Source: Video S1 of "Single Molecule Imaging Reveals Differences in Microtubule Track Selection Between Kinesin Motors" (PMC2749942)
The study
The authors image individual kinesin motor molecules in the cytoplasm of live cultured cells and ask how different kinesin families use the varied microtubules present there.

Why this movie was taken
It is the basic single-molecule recording of Kinesin-1. A COS cell expresses KHC(1-560)-3xmCit, a truncated, constitutively active, dimeric Kinesin-1 heavy chain tagged with three copies of the yellow fluorescent protein mCitrine. Only the motor is labelled (shown in grey); microtubules are not. Expression is kept low so that single motors can be seen as small spots. Imaging is by TIRF microscopy, with the illumination angle set to reach about 500 nm into the cell, in a small region at the cell periphery, at room temperature. Single panel; in the paper's figures a yellow line like this one marks the cell edge. The printed clock runs from 0.0 to 8.0 s over 81 frames, about 0.1 s apart. No scale bar is visible.

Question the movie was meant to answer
How do individual Kinesin-1 motors behave over time in the periphery of a living cell, and where in the field?

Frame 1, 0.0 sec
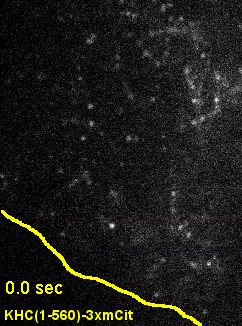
Kinesin-1 is a two-headed motor that hydrolyses ATP to step along microtubules toward their plus ends, which in cultured fibroblast-like cells mostly point to the periphery. This construct keeps the heads and dimerising stalk but lacks the tail that normally binds cargo and folds back to inhibit the heads, so it should engage microtubules without cargo. In vitro, such dimers take 8-nm steps and run about a micrometre before detaching. The recording asks how often, how long and on which of the cell's unlabelled microtubules these motors run.

At this instant, scattered motors are probably microtubule-bound: they appear as compact spots, whereas freely diffusing ones would smear into the haze within an exposure of roughly 0.1 s. Several line up in curved rows in the cell interior, including a bent chain and an arc above it, as expected if multiple motors share one microtubule. A walking motor would move only about 0.1 µm per exposure, so one motor's motion is unlikely to draw such a long row. Large areas, including much of the zone behind the cell edge, hold only isolated spots. That could reflect selective track use, sparse microtubules or tracks beyond the illumination depth. One frame cannot separate walking motors from stationary ones.

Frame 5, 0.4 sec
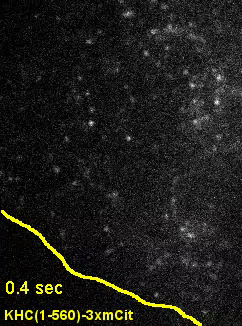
Kinesin-1 motors are exchanging between microtubules and cytoplasm within tenths of a second, and the first directed movement is just resolvable. The brightest motor behind the cell edge holds its place for two frames and is gone by 0.2 s. Detachment is the likelier cause: a full dimer carries six mCitrines, which should rarely bleach together, though motion out of the illuminated layer is possible. Also at 0.2 s, a spot appears beside the vertical row nearer the edge, probably a motor landing from solution, and it has dimmed by 0.4 s.

Just edgeward of the arc's crest, a faint motor advances toward the arc by about a spot width, and another in the interior moves edgeward slightly less. Both fit stepping, though 0.4 s is too short to prove a run. Two isolated motors farther inside stay nearly fixed, so not every compact spot is a moving motor; they may be stalled or stuck.

The interior arc keeps its outline as its bright points change, and the bent chain breaks into fewer spots. That supports several motors sharing each track, with turnover or stepping redistributing them.

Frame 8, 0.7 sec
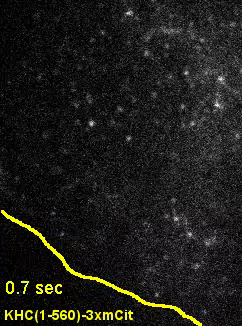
Some Kinesin-1 motors now look as if they are stepping. In the interior pair, the motor nearer the cell edge creeps steadily edgeward in each frame, by about half a spot width in total. With no scale bar its speed is only a guess, but a diffraction-limited spot that shifts this far in 0.3 s is compatible with processive walking. Its partner moves less, and the two isolated motors stay fixed.

Binding and release continue alongside. A motor appears deeper in the cell at 0.5 s and stays put through 0.7 s, while another nearby brightens at 0.5 s and is gone by 0.7 s. Behind the left part of the edge, several faint motors also vanish.

Nearer the edge on the other side, the vertical row briefly joins the cluster below it at 0.5 s, then resolves into separate motors along an edgeward curve. These probably share a microtubule, but I cannot tell walking from fresh landings there. The bent chain similarly smears along its axis at 0.5 s, perhaps from several unresolved motors or one sliding diffusively.

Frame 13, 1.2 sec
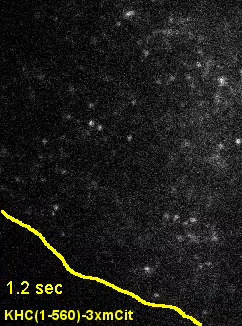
Motors keep landing and releasing, but runs now become clear when followed over many frames. Just edgeward of the arc's crest, one motor has moved straight toward the arc since 0.0 s, covering about two spot widths before it stops near 1.0 s. Behind the left part of the edge, a faint motor moves roughly parallel to the edge by nearly a spot width, and another on the arc's shoulder shifts about that far toward the crest. Steady motion along a line is what ATP-driven stepping predicts. In the deep bright pair, the candidate walker had gained about one and a half spot widths when it dimmed into haze after 0.7 s, so it probably ran and then let go.

Other motors only dwell. One lands in the open interior at 0.9 s, holds its place through 1.1 s and is gone by 1.2 s. Another lands just behind the edge at 1.0 s and stays, as does one behind the left part of the edge from 1.1 s. The two long-fixed interior motors still do not move, so they are probably not walking.

Motors also mark more of the arc: one lights its crest from 0.9 s without advancing, supporting a shared curved microtubule or bundle. Nearer the edge, the curved chain fades after 0.9 s and spots regroup in two short rows, perhaps through new landings.

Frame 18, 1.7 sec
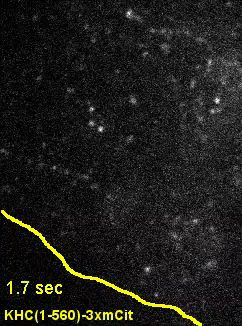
Kinesin-1 motors now mark a track that was barely visible before. From about 1.4 s, faint spots form a broken row behind the left part of the cell edge, running roughly along the edge rather than straight toward it. The row builds within about 0.3 s over a length no single walking motor could cover, so several motors probably bound one microtubule or bundle nearly together. One was already walking there: it has moved along this line since 0.3 s, about two and a half spot widths in all. A second motor, deeper in, walks edgeward toward the row by about a spot width, and a third starts along a curved path nearer the edge.

Deep in the cell, a bright motor fades from 1.4 s after gaining about two spot widths since 0.0 s, roughly parallel to the edge. One already sitting edgeward of it brightens without advancing, so the pair could falsely pass for one jump. A motor behind the edge lands at 1.3 s, stays put, and is gone by 1.6 s.

The creeping motor in the interior shifts slightly edgeward, then holds its place from about 1.3 s, as a paused or obstructed motor would. The arc stays decorated, supporting repeated use of the same track.

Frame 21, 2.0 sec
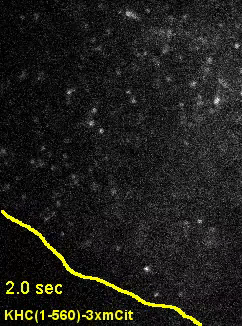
Kinesin-1 now leaves parts of the left track while appearing farther along it. Behind the left part of the cell edge, the row loses its continuous outline, but new spots extend its line by 1.8 s. One motor midway along holds nearly the same place through 2.0 s, and the jump to the newest spot is too long for one motor's step-by-step walk in 0.1 s. Fresh binding is therefore likelier than the row walking as a group.

Individual motors do walk. The isolated motor deeper in from this row keeps moving edgeward in a straight line and is now over two spot widths from its position at 1.0 s. Nearer the edge, another moves along its curved path by about a spot width, while the brightest motor there stays put, so the field is not drifting.

Elsewhere, an interior motor sharpens at 1.9 s and is gone by 2.0 s, probably through release, while another lands beside a stationary neighbour and a third lands deeper in the cell.

The arc, well decorated at 1.8 s, is patchy by 2.0 s, suggesting that its motors turn over while the track probably persists.

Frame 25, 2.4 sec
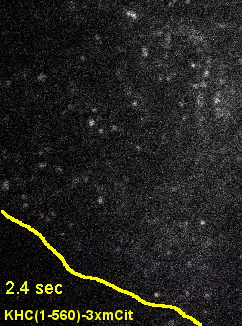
Several Kinesin-1 motors are now walking while many others bind, dwell and let go. The clearest run is the isolated motor behind the left part of the edge: it moves edgeward in nearly every frame until 2.4 s, by more than a spot width here and about three and a half since 1.0 s. Nearer the edge, the motor on the curved path gains most of another spot width. The motor well behind the edge that had paused since about 1.0 s resumes and creeps edgeward by roughly half a spot width. A stop and restart in the same direction fits a motor held up on its track, though local microtubule movement could contribute.

The brightest motor behind the cell edge, stationary until 2.0 s, is gone by 2.1 s, more like detachment than gradual bleaching. The fixed interior trio stays put while another motor lands beside it at 2.3 s and remains.

On the left track, the outermost motor holds until 2.2 s, then is gone; a new one appears by 2.4 s off the row's line, so probably on another track. On the arc, one site fades after 2.2 s while a lower one, already occupied then, brightens, pointing to exchange among several motors.

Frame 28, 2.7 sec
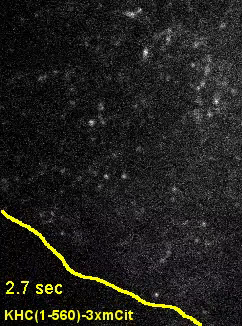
Kinesin-1 walkers advance on several tracks at once, each by only half to nearly one spot width in 0.3 s, while other motors release and land. On the left track, a motor moves along the same line, and in the same direction, as the earlier walker there. On the arc's descending limb, motors move toward the crest, whereas a motor on the neighbouring branch moves the opposite way, roughly parallel to the edge. Opposite directions on neighbouring paths suggest microtubules of opposite polarity.

The small interior cluster shows turnover best. One motor leaves by 2.5 s and a second by 2.6 s, while the brightest never moves. By 2.7 s two new spots appear beside it, off the old positions. Such sequential loss favours single motors detaching, with bleaching possible, over a shared shift in focus.

Two motors land between that cluster and the edge at 2.6 s and hold their places at 2.7 s. The motor just behind the edge stays fixed, while the one on the curved path farther in keeps creeping edgeward, even as it dims and recovers. A faint short streak emerges nearer the edge from 2.6 s, too brief to separate walking from several landings.

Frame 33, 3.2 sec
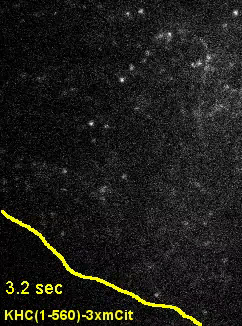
Kinesin-1 motors continue to run on several tracks while changing which parts of the arc are marked. In the small interior cluster, the brightest motor barely moves while its dimmer companion walks away by about a spot width. Two motors on the arc's descending limb advance toward the crest, and another leaves the crest down the far side by nearly a spot width. That common order around the curve fits motors of one direction following one bent microtubule or bundle.

One motor lands beyond the crest at 3.0 s and brightens almost in place by 3.2 s, when another lies between it and the dimmed motor nearer the crest. They could extend the arc's line, though neighbouring microtubules could align by chance. The descending limb is a string of separate motors at 2.8-2.9 s, but its lower half fades into haze by 3.2 s, suggesting release. Beside the limb, a fixed motor gains a stationary neighbour at 3.0 s.

Between the cluster and the edge, one of two motors disappears by 2.9 s. The streak nearer the edge lengthens edgeward at 2.8 s, but by 2.9 s mainly a spot back along it remains, which edges forward slightly as it fades. The streak was therefore probably two motors.

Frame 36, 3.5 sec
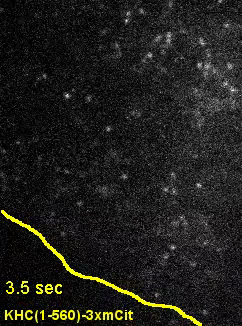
Kinesin-1 gives another clear run. In the small interior cluster, the companion moving away from its bright neighbour keeps the same direction and brightens, adding most of a spot width in 0.3 s and about two since 2.7 s. The neighbour stays put through 3.4 s and is missing at 3.5 s; while visible it never shared the movement, so drift of the whole region cannot explain it. The path is oblique, more along the cell edge than toward it, as walking on a bent or slanting microtubule would be. On the left track, the walker also continues, by about half a spot width along the row.

Beyond the arc's crest, the brightest recent lander is gone by 3.3 s. Two motors beside it shift by about half a spot width, across the arc's line rather than along it. They may ride a microtubule moving sideways or walk on crossing tracks, which weakens the idea that this extension is one stationary microtubule.

Landing continues: two motors appear in the open interior at 3.4 s and hold through 3.5 s, while another nearer the edge stays fixed from 3.3 s.

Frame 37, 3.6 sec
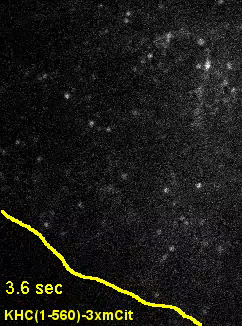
Kinesin-1 motors again exchange between microtubules and cytoplasm, and 0.1 s is too short for any run to lengthen measurably. The bright interior motor that was missing at 3.5 s is back in exactly the same place. Its absence was probably a brief dark state or an immediate replacement at the same site, not a lasting release.

In the open interior, one motor releases while another lands nearer the cell edge, beside a motor that stays fixed. The gap between the lost and new spots is many spot widths, far beyond what a walking motor could cover in one frame, so this is not a single run. Another motor also lands just behind the left part of the edge, probably from solution.

Deep in the cell, one motor site brightens sharply almost in place while its close neighbour dims. A second motor binding within the same unresolved spot is likelier than stepping, though a motor settling closer to the coverslip would also brighten. Nearby, three motors resolve into a short oblique row, probably sharing a microtubule. Several other motors hold their positions, so the field as a whole has not drifted.

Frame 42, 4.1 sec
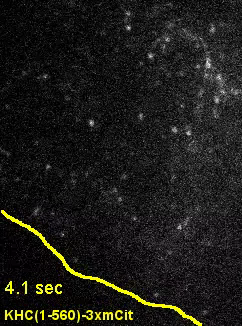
Kinesin-1 now draws the deep curved tracks most clearly: by 4.1 s motor signal runs from the arc's crest down to the bright deep site and into spots beyond it. This is unlikely to be one long microtubule. Motors on the descending limb have been advancing toward the crest, whereas one on the branch beyond moves away from it, by about a spot width here and over two since 3.1 s. Kinesin-1 walks only toward plus ends, so at least two oppositely oriented microtubules probably meet or overlap here. The bright site nearly holds its place through 4.0 s, then dims and stretches along the limb, perhaps as unresolved motors separate.

Runs continue elsewhere. Nearer the edge, a motor walks edgeward by about a spot width, and a new walker follows the left track in the same direction as its predecessors, by slightly more.

Edgeward of the arc, one motor lands at 3.9 s and stays put; a faint streak beside it at 4.0 s is followed by a second compact spot, probably another arrival. Nearby, a dimmer motor shifts obliquely edgeward by about a spot width, mostly between 3.7 and 3.8 s, so uneven stepping and exchange with a neighbour both fit. Nearer the edge, two long-held motors vanish by 3.9 s.

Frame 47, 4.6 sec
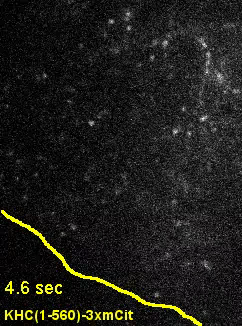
Kinesin-1 motors now fan out along the deep curved track by walking. The bright site on the arc's descending limb strengthens and lengthens at 4.2 s, then separates into a string of weaker spots by 4.6 s, several of which advance toward the crest; the leading one gains over a spot width. On the branch beyond, a motor moves the other way by about a spot width. Crowded motors are hard to follow one by one here, but the consistent direction on each path favours stepping over random spreading.

Isolated motors run too: the one nearer the edge continues edgeward, about two spot widths since 3.3 s, and the one beyond the arc's crest moves steadily off across the arc's line.

In the interior pair, one motor site brightens by more than half at 4.3-4.4 s and then falls back almost in place, probably because a second motor bound briefly within the same spot. A neighbouring motor creeps edgeward by about half a spot width, but local track movement could account for part of that.

New motors land deep in the cell at 4.4 s, beside the interior pair, and behind the left edge at 4.2 s. The interior motor that had been moving edgeward dims at 4.4 s and is gone by 4.5 s, probably ending its run by release.

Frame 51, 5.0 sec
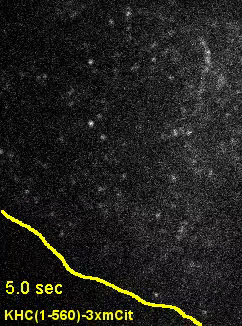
Kinesin-1 motors now light a fork in the deep track. At 4.7-4.8 s they fill an oblique branch joining the lower part of the arc's descending limb to the bright site beside it; by 5.0 s the branch has faded to haze while the limb above stays decorated. Motors on the limb keep moving toward the crest, while one farther out on the branch moves away. Separate turnover and opposite directions both argue for two crossing or antiparallel microtubules or bundles.

Away from the fork, motors walk as well as dwell. The motor beyond the crest gains most of a spot width across the arc's line, and another inside it moves about half that, edgeward. One lands in the open interior at 4.7 s and creeps edgeward by about half a spot width by 5.0 s; another lands beside the long-fixed motor at 4.8 s and holds its place. A bright motor between the limb and the interior pair is gone by 4.7 s, while the pair stays put and signal between its members rises, then falls, by 5.0 s.

Nearer the edge, a motor seen at 4.8 s holds at 4.9 s, then gives way to a short oblique streak at 5.0 s, from several motors or brief diffusion along a track.

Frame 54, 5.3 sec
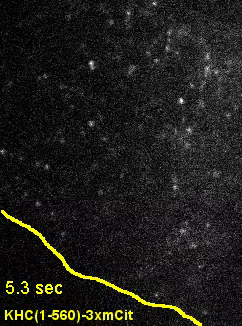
Kinesin-1 motors land, dwell and walk on several tracks. Behind the left part of the edge, a faint motor has moved edgeward from its position at 4.8 s by over a spot width, nearly one of them in this interval. Motors on the arc's descending limb continue toward the crest, and one between the arc and the interior moves obliquely edgeward by most of a spot width. On the vertical row a motor steps edgeward, and at 5.3 s another appears ahead of it, too far for the same motor and so probably a fresh landing.

The clearest arrival lies between the arc and the interior pair: a motor appears faintly at 5.1 s, then brightens in place to become one of the brightest by 5.3 s. A second motor binding or a closer approach to the coverslip could explain the gain. Another motor lands by 5.2 s against the one that arrived in the open interior at 4.7 s, on its edgeward side, and both remain. The long-fixed interior motor dims by 5.3 s without moving, to a level it has shown before, so no permanent bleaching is implied.

The limb is decorated farther down at 5.2 s, then breaks into separate spots by 5.3 s. A short row also appears across from it in one frame, too fast for one walker.

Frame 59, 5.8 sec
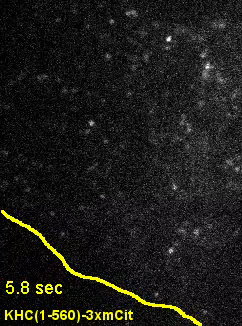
Kinesin-1 motors walk edgeward at several places while others bind and disappear. Nearer the edge, an oblique streak at 5.4-5.5 s tightens into a bright compact motor by 5.6 s, which then moves along the streak's own line toward the edge, about a spot width since 5.4 s. A walker joined by a second motor fits, and brief diffusion before tight binding is not needed. Behind the left edge, the faint walker seen since 4.8 s gains another spot width in the same direction.

The motor that landed in the open interior at 4.7 s had crept about a spot width and a half edgeward. It stays bright through 5.6 s and, with its recent neighbour, is gone by 5.7 s. An abrupt loss favours release over bleaching of up to six mCitrines. The long-fixed interior motor nearby remains. The bright motor between the arc and the interior pair also vanishes by 5.7 s; it wavered around one position without net advance, so it was not running. A motor landing in the open interior at 5.5 s shifts obliquely by about a spot width as it fades after 5.7 s.

On the arc, a motor lands near the crest at 5.7 s and brightens in place. A short oblique row appears beside the limb at 5.6 s, consistent with crossing or bundled tracks.

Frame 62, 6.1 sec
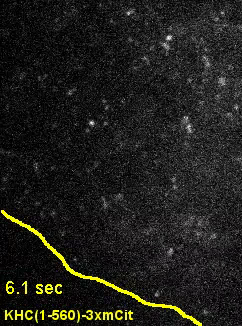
Kinesin-1 motors redistribute on the deep tracks by walking as well as by turnover. On the arc's descending limb, the bright site stretches into a short streak along the track at 5.9 s, then breaks into weaker spots by 6.0 s, and by 6.1 s signal remains mainly higher on the limb, toward the crest. Release of some motors and crestward stepping of others both fit. Where the branch leaves the limb, another motor moves the opposite way by over half a spot width, repeating the direction of earlier walkers on that branch. Beside the limb, a dim motor brightens almost in place by 6.1 s.

Both members of the interior pair brighten at 6.0 s without separating, so additional motors may have bound there; a track rising closer to the coverslip would also explain the joint gain.

Behind the left edge, a short streak forms at 5.9 s as the motor walking edgeward since 4.8 s, now about three spot widths along, closes on a second motor just ahead of it. The pair lasts through 6.1 s and its signal shifts only slightly farther. Two motors nearer the edge give way to haze by 5.9 s, while the long-fixed interior motor stays put.

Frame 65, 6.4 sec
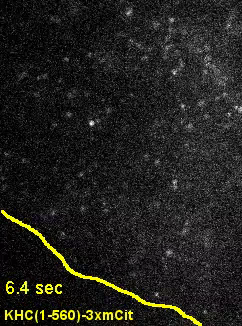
Behind the left edge, Kinesin-1's run comes to a halt. The short streak there tightens by 6.2 s into one spot at its edgeward end, a place already occupied at 5.9 s, and makes no clear further advance by 6.4 s. The walker has either stopped against a stationary motor or released beside it; a stuck motor can block others on a shared protofilament.

Elsewhere motors still move. At the deep fork, one walks outward along the branch by about a spot width, and an interior motor between the fork and the long-fixed motor moves obliquely edgeward by nearly as much. The long-fixed motor stays put, so the field is not drifting.

Nearer the edge, a compact motor gives way to an oblique streak at 6.2 s, which resolves into two spots at 6.3 s; by 6.4 s the deeper one remains, almost where the first motor began. A second motor passing or briefly binding ahead of it explains this better than diffusion of one motor.

In the interior pair, the deeper member is gone or nearly so by 6.2 s, and its partner dims almost in place by 6.4 s. Deeper in, motors land at 6.2 and 6.3 s and dwell. The brightest deep motors give way to a faint row by 6.3 s, probably after release, leaving weaker signal along the track.

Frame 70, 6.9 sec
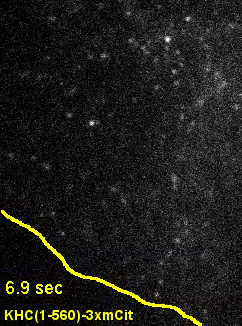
Kinesin-1 now outlines a path to the cell margin, along which earlier motors walked edgeward. At 6.5 s the compact motor nearer the edge has a second beside it, edgeward by more than a spot width. Both are present together, and only the edgeward one remains at 6.6 s, so this is probably a new landing and a release; the newcomer dims almost in place. By 6.9 s spots form a bent row from there to a fixed motor at the edge, probably along one microtubule or bundle, though chance alignment is possible.

In the interior, a motor keeps moving obliquely edgeward, about two spot widths between 6.0 and 6.8 s, then is lost. The brighter interior motor beside it does not move.

Deep in the cell, motors gather on the tracks through 6.7 s, then mostly disappear by 6.8 s, as clustered turnover or track movement in depth would produce. Another site appears faintly at 6.7 s and brightens sharply in place, perhaps as a second motor binds. A motor landing at 6.5 s persists through 6.9 s, shifting by less than a spot width. Behind the left edge, the motor at the end of the earlier run stays in place.

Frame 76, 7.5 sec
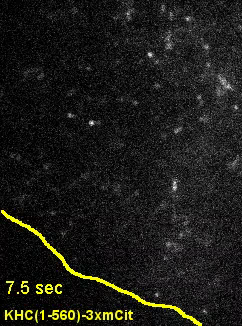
Kinesin-1 motors gather on tracks already in use, and several walk along them. On the vertical row, a motor appears behind a nearly stationary one and approaches it, moving edgeward by about a spot width. Beyond the arc's crest, a faint motor moves across the arc's line by about as much, in the same direction as one at 4.1-5.5 s, which supports a microtubule crossing there. On the branch at the foot of the arc's descending limb, signal thickens into an oblique streak as a motor shifts outward by over a spot width, again the direction used before.

The brightest deep motor stays compact through 7.1 s; its signal then extends edgeward, and by 7.5 s the stronger part lies about a spot width or more from the start. One of two unresolved motors stepping fits, as does a new arrival beside one that releases. Other gains are stationary: a faint interior motor sharpens at 7.2 s and dims by 7.5 s, and a motor landing at 7.4 s brightens almost in place.

Toward the margin, a faint line reappears along much of the bent row at 7.2 s, supporting a real shared track. One motor brightens on it at 7.4 s, then gives way to weaker spots. The fixed motors at the edge and in the interior remain, arguing against field drift.

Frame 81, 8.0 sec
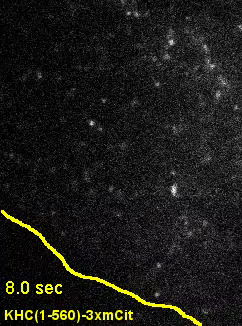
Kinesin-1 ends the recording clustered on the same few tracks, still binding, walking and releasing. Farther in from the margin, the walker on the vertical row closes on the slower motor ahead of it until their spots overlap, and the site becomes one of the brightest in the field by 8.0 s. A moving motor queuing behind a paused one explains both the edgeward shift and the brightening. Beyond the arc's crest, two motors continue along the crossing track in the same direction, by up to one and a half spot widths.

At the foot of the arc's descending limb, the branch's streak breaks into separate motors, while signal higher up resolves into a chain from the crest by 8.0 s, showing a persistent microtubule or bundle with changing occupants. The deep bright motor is compact again by 7.6 s, about a spot width from its place at 7.1 s, and advances no further.

Toward the margin, a faint oblique line at 7.7 s is followed by a compact motor at its edgeward end, which then holds from 7.8 s; brief diffusion and landing on a shared track both fit. A row of four interior motors persists from 7.6 to 7.8 s without advancing.

Across these 8 s, motors both reuse particular tracks and make processive runs along them, and on each track walkers keep one direction.

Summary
KHC(1-560) lacks the cargo-binding, self-inhibiting tail, so each dimer can bind a microtubule directly, step with ATP and let go. Through the 8 s, Kinesin-1 motors land, walk or dwell, and release. Followed over a second or more, many make directed runs: typically about 1.5 spot widths per second for 1-2 s, covering around two spot widths, with the longest covering four or more. Motors repeatedly decorate curved tracks deep in the cell: the arc is lit at 0.0 s, patchy by 2.0 s, well marked at 4.1 s, forked at 4.7-4.8 s and a chain of separate motors at 8.0 s. Other tracks lie behind the left edge, along the vertical row and its bent continuation toward the margin, and across the arc. On each track nearly all walkers go the same way: along the left row, edgeward on the vertical row, toward the crest on the arc's limb, and the opposite way on the branch beside it. A few motors never move. No growing accumulation at the cell edge is seen.

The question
The movie largely answers it. Individual Kinesin-1 motors bind, make short processive runs and release, alongside motors that pause or stay fixed. A clean example moves edgeward by about three and a half spot widths from 1.0 to 2.4 s; others run at 1.2-3.5 s, 2.7-3.8 s and 3.3-4.8 s. If a spot is 0.25-0.3 µm wide, typical speeds are about 0.4-0.5 µm/s and the fastest about 0.7, somewhat below in vitro values of 0.87-1.05 µm/s for truncated human Kinesin-1 (PMC9365671); without a scale bar this is a guess. Runs are probably undercounted where motors overlap. Use of the field is uneven: the same few paths are used repeatedly while large areas hold only scattered spots. This suggests use of particular microtubules, but unlabelled microtubules leave selectivity unproven.

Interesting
1. Four sites keep their positions for the full 8 s, two of them close to the cell edge. The brightest, in the interior, goes dark only at 3.5 s, returns in place by 3.6 s and shows no lasting bleaching. These could be stalled or inactive motors, small aggregates, or motors stuck to the coverslip. The immobility is clear, the cause unknown. Counting bleaching steps, labelling microtubules and comparing a rigor mutant would help.

2. Walking direction is consistent on each path but opposite on the arc's limb and its branch, so the fork probably joins microtubules of opposite polarity. Only about half of the runs head toward the cell edge, so plus ends here need not all face the margin. Labelling growing plus ends in the same cell would test this.

3. The most-used tracks are curved. Kinesin-1 is known to move preferentially along stable microtubules (PMC9998657), while acetylation alone does not change its speed or run length in vitro (PMC3411631). The curved tracks may be stable microtubules, or simply those within the illuminated layer. Reuse is fairly certain, preference only possible. Imaging tubulin, then staining for acetylated or detyrosinated tubulin, would test it.

4. Motors sometimes meet: one run behind the left edge ends at a stationary motor (5.9-6.2 s), and a walker closes on a slower one on the vertical row (6.9-8.0 s). Obstacles may shorten runs in cells, though my confidence is low. Two-colour labelling of single motors would distinguish queuing from exchange.

